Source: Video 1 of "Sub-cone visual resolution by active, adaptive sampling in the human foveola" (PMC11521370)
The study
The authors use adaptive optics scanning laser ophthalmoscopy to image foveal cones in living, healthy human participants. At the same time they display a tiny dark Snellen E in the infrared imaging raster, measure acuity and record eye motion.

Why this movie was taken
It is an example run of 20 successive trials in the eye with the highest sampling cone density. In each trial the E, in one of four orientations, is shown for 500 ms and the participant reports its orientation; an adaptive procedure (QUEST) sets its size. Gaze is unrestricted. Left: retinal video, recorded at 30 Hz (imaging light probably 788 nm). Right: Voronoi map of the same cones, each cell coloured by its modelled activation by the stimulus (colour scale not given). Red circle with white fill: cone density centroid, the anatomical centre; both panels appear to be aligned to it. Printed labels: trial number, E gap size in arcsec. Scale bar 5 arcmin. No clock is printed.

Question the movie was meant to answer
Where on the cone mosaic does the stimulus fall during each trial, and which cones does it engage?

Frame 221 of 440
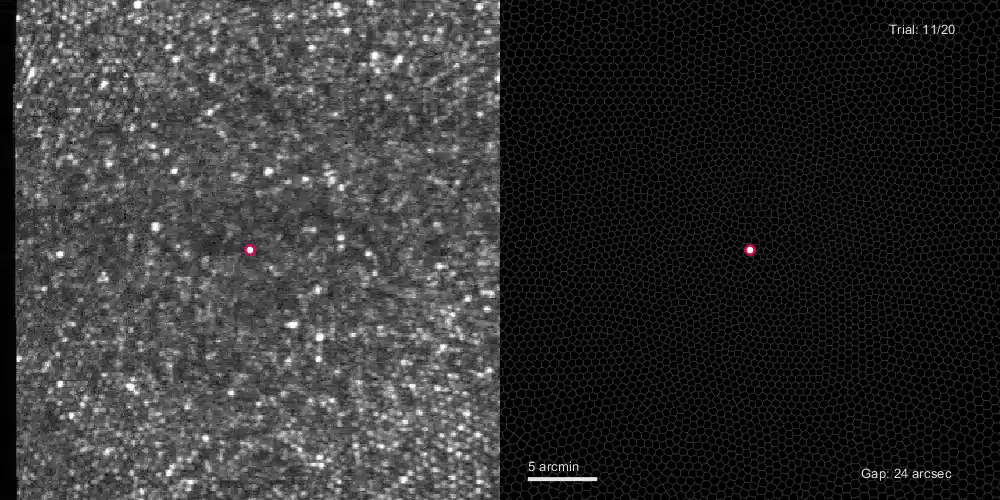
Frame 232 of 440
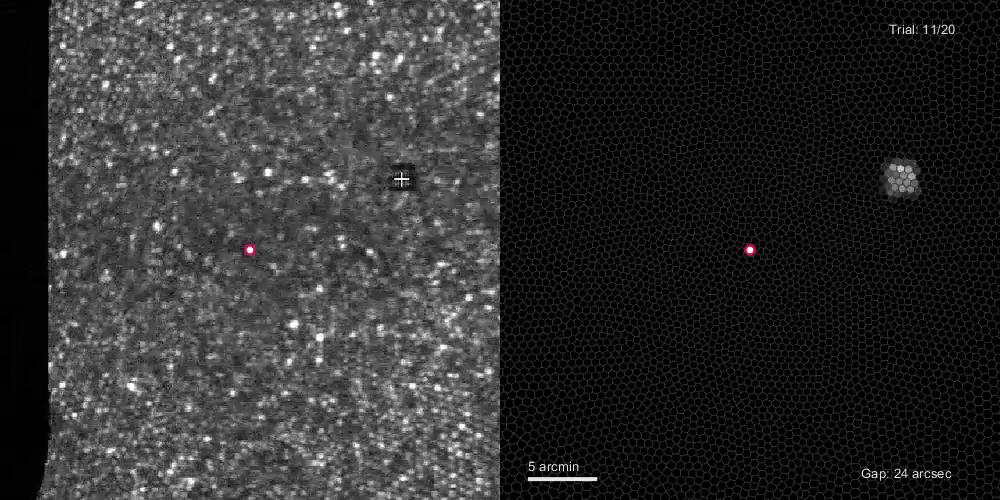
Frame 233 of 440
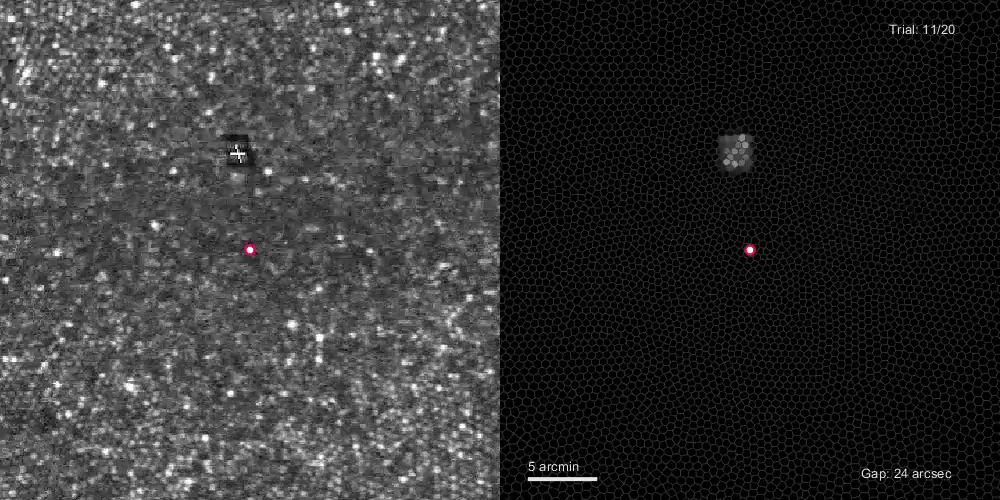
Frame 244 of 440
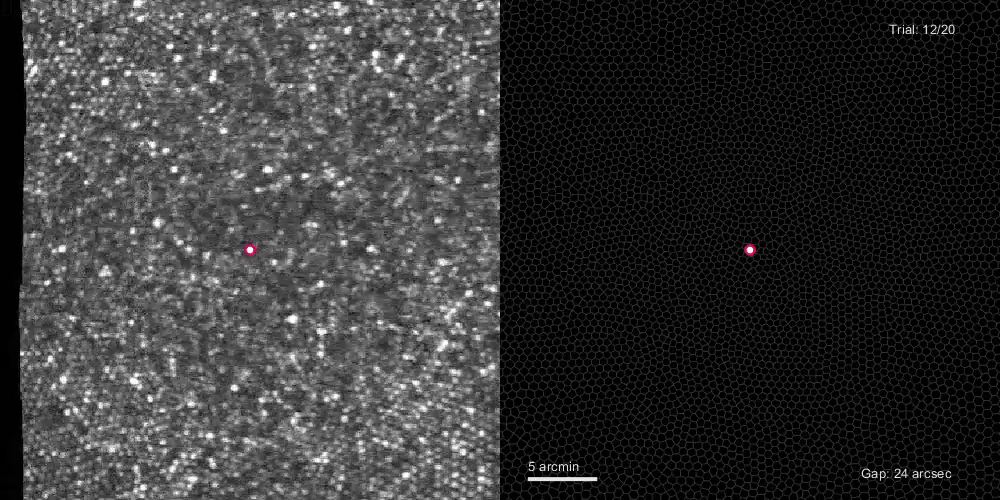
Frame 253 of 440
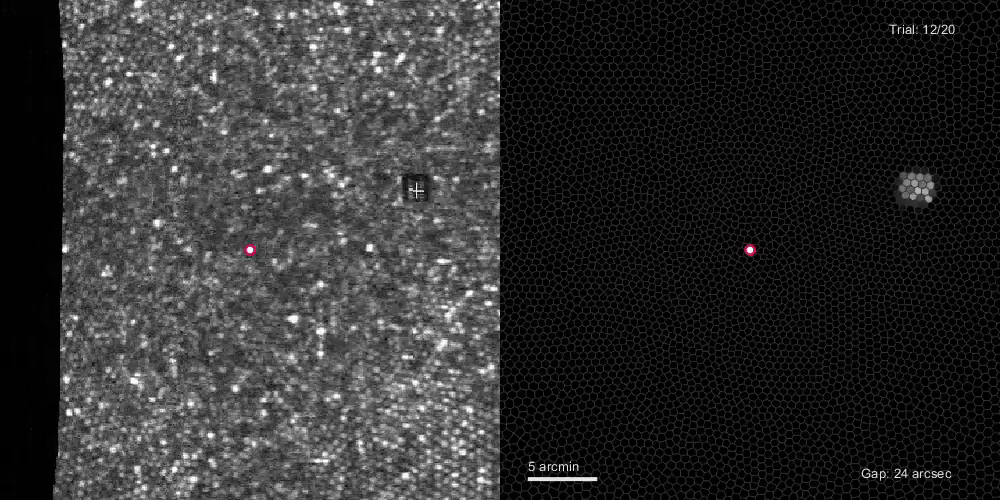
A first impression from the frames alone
Letter strokes finer than a local cone row still seem to be read correctly. Seen: the gap stays at 22 to 24 arcsec while the letter lies on cones whose rows were estimated at about 25 to 29 arcsec, and the modelled patches rarely show separate limbs. The gap falls after trials 12, 13 and 15. Inference: those trials were probably answered correctly, so resolution may exceed what one static sample of the mosaic allows, perhaps because drift supplies successive alignments. A guess succeeds one time in four and row spacing is only estimated, so this run alone cannot prove it.

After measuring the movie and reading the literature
Letter detail finer than cone rows is readable
In this run the letter's direction was reported correctly, by our reconstruction of the answers, in 11 of 15 trials whose strokes were narrower than the spacing of the cone rows beneath them, which is the main published result of the source paper.

The movie cannot show why the letter was readable: it has no stabilised or brief-flash control, and the answers are not printed. What it can show is whether the gaps were below the cone row spacing, and the staircase labels let the answers be decoded.

The first reader noticed that the gap stays at 22-24 arcsec in trials 11-16 while cone rows looked coarser. I segmented the cones from the Voronoi panel and tracked the letter. In 6 of 6 trials the rows under it are wider apart, 26.1-28.4 arcsec, so the gap is 0.81-0.90 of a row.

A standard QUEST rule with fitted settings reproduces the labels to rounding. Every acceptable setting gives one answer string for trials 1-19; flipping any answer, or shuffling the labels, breaks the fit. Trials 11, 12, 13, 15 and 16 decode as correct and 14 as wrong. Over the run, 11 of 15 trials with gaps below a row were correct, where guessing predicts about four. The lowest-density eye gives 11 of 14.

Two corrections. Trials 11 and 12 contain shifts of 12 and 19 arcmin at frames 233 and 256, so they are microsaccade trials, which the authors exclude. Without them the window holds 3 correct of 4, too few alone; the run holds 9 of 13. And the modelled patches look shapeless but are not: template matching recovers orientation in 255 of 300 single frames.

That bears on the interpretation. Row spacing limits faithful reconstruction, not a choice among four known letters. A static template observer on this mosaic, ignorant of exact position, can score well below the row spacing, depending on assumed noise, and adding the recorded drift changes little in my model. The model has no neural dynamics, so it shows available information, not what people use. Flashes of 3 ms give human thresholds near the row spacing and 600 ms exposures 0.75 of it, and a spiking-retina model also favours motion. Yet between people, larger drift goes with worse acuity.

The finding is the headline of the source paper: thresholds beat the static limit by 18% on average, plotted eye by eye in Fig 2d, with drift offered as a reason. It is real but already reported.

One leftover failed its repeat. In Video 1 the four decoded errors fall on the least legible modelled patterns; in Video 2 they do not.

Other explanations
1. Lucky guesses: for, 3 of 4 in the window after exclusions (P 0.05); against, 11 of 15 over the run and 11 of 14 in Video 2. Probability 0.03.
2. Row spacing overestimated: for, my density is 4% under the paper's; against, the paper's density still gives 26.4 arcsec, above every gap in trials 9-20 (26 or less). 0.02.
3. Prior knowledge of four letters suffices in a static sample and drift adds little: for, checks, and the authors cite Ruderman & Bialek; against, human threshold at 3 ms is about Nyquist. About 0.3 as main cause.
4. Trials 11-12 helped by a microsaccade: possible for those 2; not needed for 13, 15, 16.
5. Label differs from drawn letter: against, measured width matches in the 2 trials read. 0.01.
6. Decoding wrong because the laboratory used another QUEST setting: against, one string fits across all acceptable settings in both movies. 0.03.

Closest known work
PMC11521370 (source, opened): same claim, same data; nothing of the finding is left as new. PMC12922710 (opened; Lukyanova 2026, same laboratory): same task, exposure varied, 1.07 x Nyquist at 3 ms to 0.75 x at 600 ms; it supplies a motion/duration test this run lacks. PMC11831129 (passages opened; Nghiem 2025): ideal Bayesian classifier on simulated ganglion-cell spikes with eye motion from adaptive optics recordings; no-motion gives poorer results, whereas my model without neural dynamics finds little difference. PMC13042072 / PMC13719164 (abstracts only): eye motion and acuity under emulated cone loss. PMC5283083 (Ratnam 2017): not openly readable. Left over: only the decoding of answers from labels and the microsaccade correction, which are checks, not biology.

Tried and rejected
A coarse QUEST grid gave a near-miss string with several labels off; finer grids gave one string. The first moving-observer run stopped before Video 2 and was repeated on both: moving was slightly better in 5 of 9 Video 1 conditions at 19-24 arcsec where neither was at ceiling, but not in Video 2, and at 21 arcsec in a check static was higher (0.94 against 0.88). Fig 1f is not the Video 1 run: orientations differ. Legibility predicting errors failed in Video 2.

